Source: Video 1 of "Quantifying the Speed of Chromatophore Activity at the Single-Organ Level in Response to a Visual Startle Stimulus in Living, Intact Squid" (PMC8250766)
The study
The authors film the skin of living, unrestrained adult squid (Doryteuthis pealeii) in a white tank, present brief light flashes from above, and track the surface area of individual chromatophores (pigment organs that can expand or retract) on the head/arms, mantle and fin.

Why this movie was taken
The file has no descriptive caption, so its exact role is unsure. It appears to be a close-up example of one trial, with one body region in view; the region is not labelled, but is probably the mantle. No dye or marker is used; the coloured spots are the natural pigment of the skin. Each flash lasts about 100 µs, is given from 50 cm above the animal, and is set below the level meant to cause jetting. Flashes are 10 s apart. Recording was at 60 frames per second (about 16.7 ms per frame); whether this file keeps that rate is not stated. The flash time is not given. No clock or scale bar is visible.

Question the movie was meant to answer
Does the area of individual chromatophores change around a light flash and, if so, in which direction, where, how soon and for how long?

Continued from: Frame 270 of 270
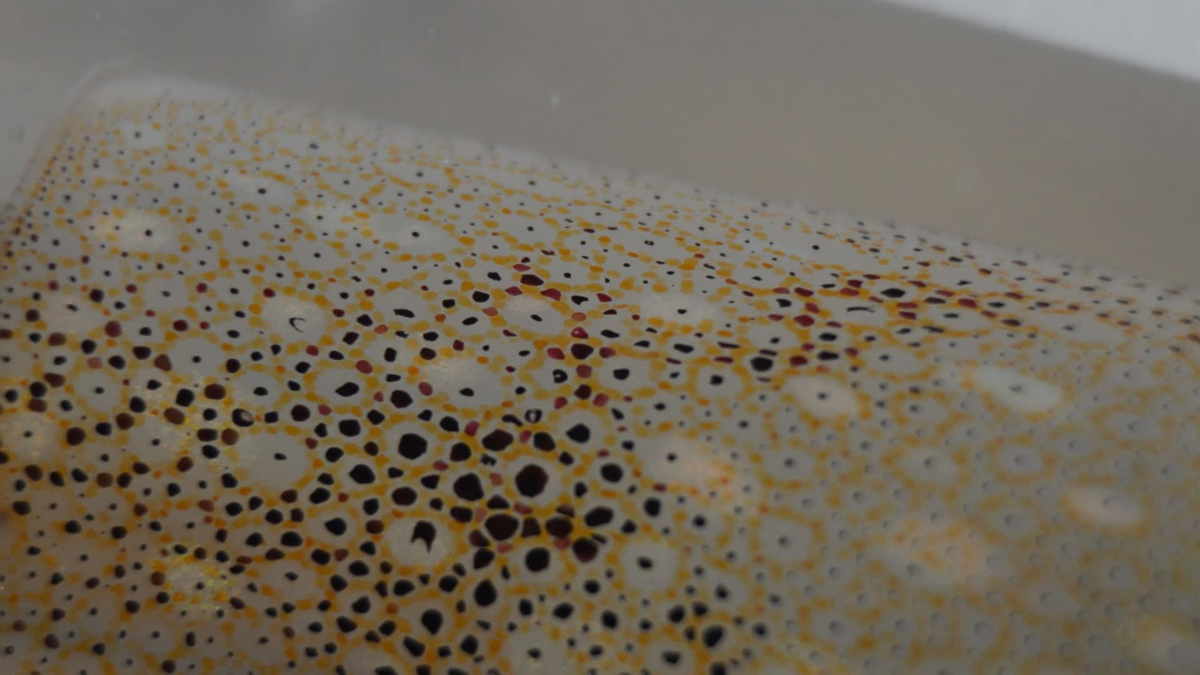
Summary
Squid chromatophores are pigment sacs opened by radial muscles under brain-driven motor neurons and closed by sac elasticity, so their area reports motor drive. Before the flash, most brown organs were pinpoints, while a central cluster stayed partly open, probably under tonic drive. Small subsets there fluctuated throughout, with a clear dip and recovery in frames 40–104.

The flash falls on frame 160, where the exposed strip peaks. A sharp image recurs every eighth file frame and the strip ramps linearly between them, so the file is interpolated eightfold; at 60 camera frames per second each file frame is about 2.1 ms. On that scale no response was visible at 17 ms (frame 168). By 33 ms (frame 176) partly open brown organs, pinpoints and some red organs were all growing. Expansion peaked at about 83 ms (frame 200), when the yellow organs were also slightly larger; the biggest cluster discs peaked at 100 ms or later. Outlying organs had mostly retracted by 117–133 ms, partly reopened near 167 ms (frame 240), then closed again. The cluster stayed wide to about 200 ms (frame 256) and was still more than a third above baseline at 229 ms (frame 270). Organ spacing varied by less than 4% and widened rather than shortened after the flash, so no jetting contraction was evident.

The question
This movie answers partly. Direction is clear: brown and red chromatophores expanded after the flash (compare frames 160 and 200), and yellow ones joined weakly. Expansion was widespread on this skin, probably mantle; head, arms and fin are not shown. It was briefer outside the cluster and longer within it. Direction may depend on the starting state or trial: another clip of the same study, titled as retraction on the mantle, shows organs shrinking after a flash.

Onset lies between about 17 and 33 ms, limited by the camera frame and resting on the 60 Hz rate; at face value of 60 file frames per second it would be about 130–270 ms. Cluster recovery is not captured, and one trial cannot exclude coincidence with spontaneous activity, although no pre-flash change was as large or widespread.

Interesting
1. Cluster organs fluctuated before the flash in different subsets at different times, over about 50 ms. This could mean separately innervated motor units with unsteady tonic drive; in *Sepioteuthis*, miniature oscillations disappear after denervation (PMC3069962). I am fairly sure of the changes, less of the cause. Test with long flash-free recordings, area correlations between organs, and motor nerve recordings.

2. Open and closed organs started in the same camera frame but parted in duration: pinpoints opened several-fold and closed soon, the largest discs widened late and stayed open, and many outlying organs reopened briefly near 167 ms. Tonic drive could prolong the response of the cluster, or the regions could receive different commands; the second opening could be another burst or spontaneous activity. I am fairly sure of the pattern, not the cause. Test by tracking the same organs across many flashes with different baselines, at a higher frame rate.

3. A notched sac widened and narrowed with its neighbours yet kept its notch throughout. This suggests a lasting pigment or muscle irregularity in an organ that is still innervated. I am confident of the persistence, not the cause. Test by imaging its muscles, nerves and pigment after stimulating its nerve.

